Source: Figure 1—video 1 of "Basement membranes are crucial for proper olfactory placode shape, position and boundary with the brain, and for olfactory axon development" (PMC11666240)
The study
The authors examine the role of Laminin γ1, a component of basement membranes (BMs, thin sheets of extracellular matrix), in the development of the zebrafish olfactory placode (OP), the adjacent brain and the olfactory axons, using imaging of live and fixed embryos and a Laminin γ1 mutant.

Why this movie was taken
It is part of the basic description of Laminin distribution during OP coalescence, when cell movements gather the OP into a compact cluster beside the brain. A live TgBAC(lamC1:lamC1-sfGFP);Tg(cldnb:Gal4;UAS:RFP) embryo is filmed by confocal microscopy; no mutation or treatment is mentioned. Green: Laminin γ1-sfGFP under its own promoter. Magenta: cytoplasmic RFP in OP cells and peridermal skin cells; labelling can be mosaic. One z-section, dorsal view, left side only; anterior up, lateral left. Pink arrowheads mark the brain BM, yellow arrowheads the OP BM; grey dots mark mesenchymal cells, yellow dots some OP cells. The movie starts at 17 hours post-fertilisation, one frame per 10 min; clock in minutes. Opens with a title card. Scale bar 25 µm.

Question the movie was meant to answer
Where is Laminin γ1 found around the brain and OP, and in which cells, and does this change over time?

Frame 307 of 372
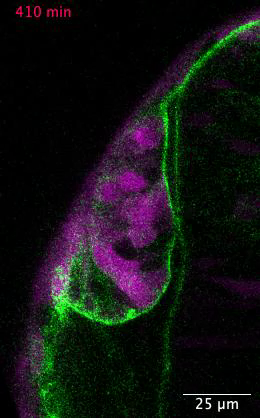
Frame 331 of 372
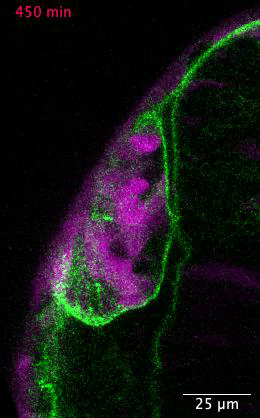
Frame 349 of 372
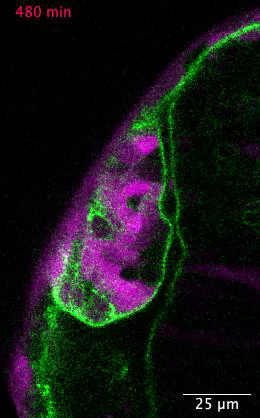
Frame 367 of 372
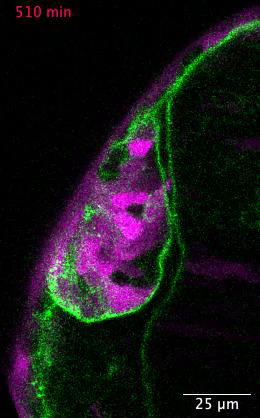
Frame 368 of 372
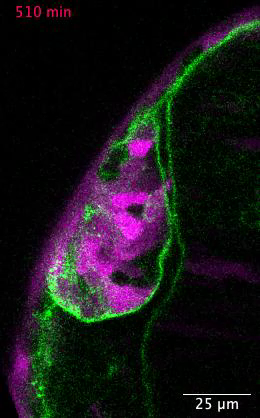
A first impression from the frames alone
A placode process appears to cross the placodal basement membrane at one fixed level, before any clean Laminin gap is visible there. Seen: an RFP-positive spot 2-3 µm long lies between the two sheets from about 460 min, keeps its level, brightens by 510 min, and is joined to the cluster by continuous RFP from about 490 min. Laminin in the sheet is only about a third weaker there, and dips of this size occur elsewhere. Established: olfactory axons must leave the placode and enter the brain, and another embryo in this study shows a gap in the placodal membrane. Inference: the process may precede and help open the exit by pushing or local proteolysis, or it may stall at the brain's sheet as an anchored tip. The order of process and gap would separate a membrane opened by axons from a preformed hole. A broad cell process or out-of-focus RFP above the sheet is possible.

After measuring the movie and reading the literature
Olfactory axons appear between two membrane sheets
In one embryo, a small red spot appears between the sheets wrapping the developing nose and brain; it is most likely a slice through the olfactory axons, which the paper already describes climbing there, and one optical plane cannot show whether axons opened the sheet.

What cannot be tested comes first: this is one z-section of one embryo, so neither an exit out of plane nor the cause of the late Laminin dip can be measured.

Zebrafish olfactory axons must leave the placode through its basement membrane and enter the brain through another. The first reader saw an RFP-positive spot between the two sheets and asked whether a process crosses the placodal sheet before it has a gap.

The spot is real: one spot, seven time points. RFP in the gap is 8-14 grey levels at 380-440 min, 28 at 450 and 87 at 510 min, usually 3-4 µm long, within about 2 µm of one level.

The crossing is not established. In four of four time points at 450-480 min a darker strip separates the spot from the cluster; RFP runs through in three of three at 490-510 min. Laminin beside the spot is above its median at 450-470 min and about 25% below it at 500-510. A dip lasts from 470 min. Single dips as deep occur elsewhere, but tracked over five time points this is the deepest (mean 0.69, against 0.75-0.84 elsewhere). That counts for real local thinning, or for an exit's edge coming into view. A dip of 0.80 was there at 440 min, before the spot. The marked exit in video 2 is usually deeper.

The paper reports that axons leave ventro-medially and first climb between the sheets. A dorsal-view section should cut that bundle as a spot. In another embryo's z-stack, resliced 20-50 µm above the arrowed exit, RFP lies between the sheets in 65 of 66 slices and apart from the cluster in 39 of 66, with Laminin no weaker beside it at six of seven levels, against 0.67 at the exit. Against this match, 27 of 66 slices are not separated, the bundle is wider than the spot, and four of twelve arrowed slices mark gaps about 25 µm higher, so the exit is a broad zone. RFP lies between the sheets in both other embryos; in neither is crossing of a whole sheet seen.

Seen: the spot, its early separation, the later bridge and dip. Inferred: that it is axon (about 90%) and a bundle cut across (about 60%). An unfinished exit in or near the plane is about 23%, active perforation about 7%. The nearest paper is the source itself; what is left is one dorsal-view example. It neither contradicts the authors' unfinished-exit conclusion nor tests it. Z-stack time-lapse with membrane-labelled axons would.

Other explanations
1. The plane contains, or drifts to, part of a multi-gap exit left unfinished. About 23%. For: lasting local dip and bridge at 470-510 min; a dip of 0.80 already at this level at 440 min, before the spot; exit arrows spread over about 30 µm dorso-ventrally in video 4. Against: spot separate in 4 of 4 early time points; Laminin normal or above beside it at 450-470.
2. Axons actively thin or perforate a finished sheet here. About 7%. For: the order spot (450), dip (from 470), bridge (from 490). Against: n = 1, one plane; the 440 min dip precedes the spot; in both other embryos interruptions are already there near axon tips.
3. Out-of-focus RFP from a bright placode cell. About 5%. For: cells brighten, and gap and cell RFP do correlate along the sheet at first (0.54 at 450, 0.39 at 460, 0.31 at 470). Against: correlation is -0.14, 0.19, -0.33, -0.20 at 480-510 and a dark strip lies between.
4. RFP-positive brain or mesenchymal cell. About 4%. For: faint RFP streaks in the brain. Against: they lie elsewhere and the spot is confined between the sheets.
5. Compression or channel bleed. About 1%: seven time points, red strong where green is weak.

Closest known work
PMC11666240 (source, opened): same line and stage, RFP-positive axons between the two sheets and an exit with several small gaps. Differs: frontal view. Left as new: only a dorsal-view example, in one embryo, of a spot that is apart from the cluster before a partial Laminin dip; not enough for a new claim.
PMC5561127 (opened): axon tips stay attached to the brain surface while cell bodies move away, then protrusions extend dorsally; passages read have no Laminin imaging.
PMC6362287 (opened): pioneer sensory axons enter the spinal cord with invadopodia, entry hindered by a metalloprotease inhibitor; other tissue, entry not exit.
PMC6581915 (abstract only): immune cells breach membrane by proteolysis or by existing weak spots.

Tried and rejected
Noise or compression: rejected (seven time points). Blur: not excluded, unlikely after 470 min. Clean gap: none found (lowest ratio at the spot 0.62). 'The dip is nothing special': rejected after tracking, since it is the deepest 5-point dip in the traced rows, although single dips as deep occur elsewhere. My first exit level in video 4 (y about 297, by eye) was replaced by the median arrow tip (y 306); levels shift by about 5 µm. At 55 µm dorsal the tracing fails (RFP beyond the traced brain sheet in 7 of 9 slices) and is not used. Tracing at 380-390 min picked up cell signal and is not used for dips. First script failed on an import.

